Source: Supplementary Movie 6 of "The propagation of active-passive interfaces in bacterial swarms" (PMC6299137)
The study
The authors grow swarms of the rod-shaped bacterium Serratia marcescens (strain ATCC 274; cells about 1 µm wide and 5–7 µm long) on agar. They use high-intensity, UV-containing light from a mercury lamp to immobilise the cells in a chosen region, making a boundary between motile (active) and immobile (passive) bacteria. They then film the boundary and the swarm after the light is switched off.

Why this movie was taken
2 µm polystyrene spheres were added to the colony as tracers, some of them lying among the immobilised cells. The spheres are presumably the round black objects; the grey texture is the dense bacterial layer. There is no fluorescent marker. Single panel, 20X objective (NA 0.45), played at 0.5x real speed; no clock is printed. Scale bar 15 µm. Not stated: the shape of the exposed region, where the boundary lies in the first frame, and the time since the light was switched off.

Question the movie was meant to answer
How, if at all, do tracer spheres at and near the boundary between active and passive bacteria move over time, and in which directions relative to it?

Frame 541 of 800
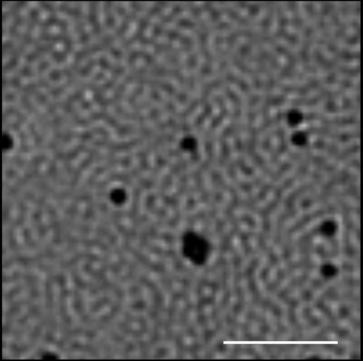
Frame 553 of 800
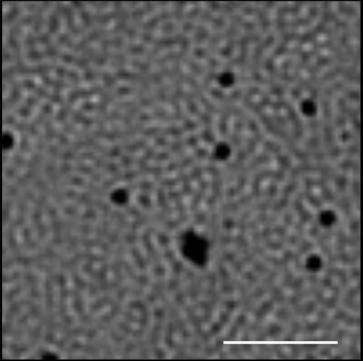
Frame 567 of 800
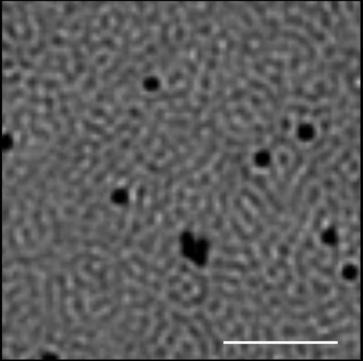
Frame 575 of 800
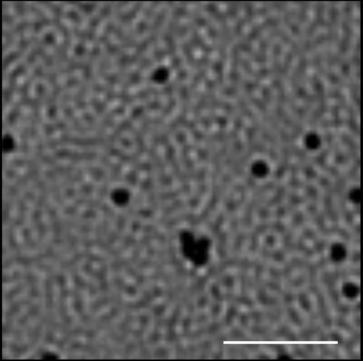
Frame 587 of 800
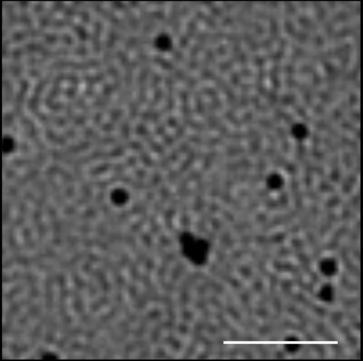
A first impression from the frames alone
A slow fringe holds a sphere long after the rod pattern around it starts rearranging. Seen: the lasting rod pattern recedes past the partner, ending about 3 µm short of it by 649, yet the partner stays within a few tenths of a micrometre of its site until about 667. It then creeps in small steady steps, unlike the bursts of free tracers. Inference: between jam and open swarm there may be a third state, a crowded layer a few micrometres wide that flows slowly and still confines a 2 µm sphere. It may be a mixture of immobile and motile rods. Weak adhesion of the sphere to agar could also explain the delay.

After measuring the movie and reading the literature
Bead lingers in the swarm's slow border
A small bead at the edge of a patch of immobilised bacteria stays nearly still in a slowly rearranging border before the swarm carries it off; the source paper already plots what appears to be this same bead and describes that border, and whether the border or weak sticking holds the bead was not settled here.

The bead does linger. It stays within 0.5 µm of its starting place until about frame 675 and is over 1 µm away from 679. It is not motionless: its jitter rises after about frame 450.

Where the edge lies is harder to state than the first reader implied. My own first map was wrong, because the bead's fixed image counted as frozen pattern. An edge fitted only to either side of the bead passes it at about frames 241-291 and lies roughly 6 µm behind it from 461. But a tongue of jam reached closer: texture 2 to 5 µm on its jam side was still frozen at 461 and had loosened to about 0.6 by 605-669. On the swarm side the texture was already rearranging at 451. The bead therefore outlasts the frozen pattern around most of its rim while one side stays slow.

Does that slow side hold it? This remains untested. Jam-side memory falls gradually beforehand, but does not drop at release: 0.69, 0.71 and 0.66 at frames 653, 669 and 685. I withdraw my earlier statement that release followed the loosening of neighbours. Sticking to agar could not be tested, since no free tracer came within 5 µm of the jam, and a nearby clump stays fixed even after its surroundings are fully active. Rising jitter and slow departure speak against a firmly stuck bead.

The slow fringe is real. Texture memory falls gradually over about 5-6 µm, against about 1-2 µm for a synthetic sharp edge. The contrast holds in all three movies measured: this one, Movie 4 and Movie 2. The fall is smooth, with no plateau and no second population of values, so it is a gradient, not a third state.

Once moving, the bead drifts at about half free-tracer speed and then bursts. Unusual steadiness is not supported: 23% of free-tracer windows are as steady.

The source paper already contains the core. Its Fig. 4a tracer appears to be this bead, mirrored, with matching path and speed; the legend lists caging, fluctuation, dislodging, sliding along the interface and escape. The Methods define a length over which passive cells are pushed 'without being completely dislodged', and Fig. 3b plots flow decay time against distance, peaking at the interface. What is left is a detail from one bead.

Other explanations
1. Weak adhesion to agar or pinning, about 15% as the main cause. For: a bead clump at x196 y248 stays within about 1 to 2 px of its site for all 800 frames although texture round it is active by 501-681; the flank-fitted edge passed P some 300 frames before it left; no memory drop at release. Against: rising jitter and gradual departure, and the bead buffer contained a little Tween 20. Not excluded.
2. Blur or halo creating a false fringe, under 3%. For: the bead's halo did corrupt my first edge distances. Against: sharp-edge controls in 3 of 3 movies fall off much faster.
3. A ragged or moving edge averaged into intermediate values, likely a partial contribution. For: the edge fits scatter about 1 µm and a tongue of jam reaches P. Against it as the whole cause: frame-to-frame values are unimodal and intermediate.
4. A distinct third state with a plateau, about 5%. Against: smooth gradient.
5. Slow flow beside a wall without a crowded layer. It may explain the outer fringe; against it as the whole cause, texture 2-5 µm on the jam side persists at lag 64 (0.6 at 669).

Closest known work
PMC6299137 (source; opened: text passages, Figs 2-4, supplement): same movie, apparently the same bead, same order of events, same boundary layer. Left as new: only the side-by-side texture memory round one bead and the absence of a plateau or a memory drop at release. Other search hits were not opened, only their abstract openings seen: PMC11509676 (colloids in quasi-2D Serratia suspensions, no jam edge), PMC9200279 (B. subtilis swarm-to-biofilm transition), PMC7963483 (stress-induced swarm-to-biofilm transition). No hit seen in checks describes a bead held at such an edge apart from the source.

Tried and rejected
Withdrawn from my first report: (a) the edge distances of a check, corrupted by the bead's halo; (b) 'released as jam-side neighbours loosen', since fixed-site memory does not drop at release and is ordinary for the edge distance; (c) Q's fall from 0.80 to 0.36, because the ring followed the moving bead and the lag window crossed its release. In a check, pre-611 matched comparisons for P (0.15-0.84 against 0.97) used a direction from the corrupted edge map and are discarded. First blob tracker merged P and Q, replaced in a check. Frame-rate fit to Fig. 4a was loose (19-25 file frames/s), so times are in frames. Plateau and two-peaked mixture looked for, not found. Free tracers at P's edge distance: none within 5 µm. Late windows of Movies 2 and 4 unusable.

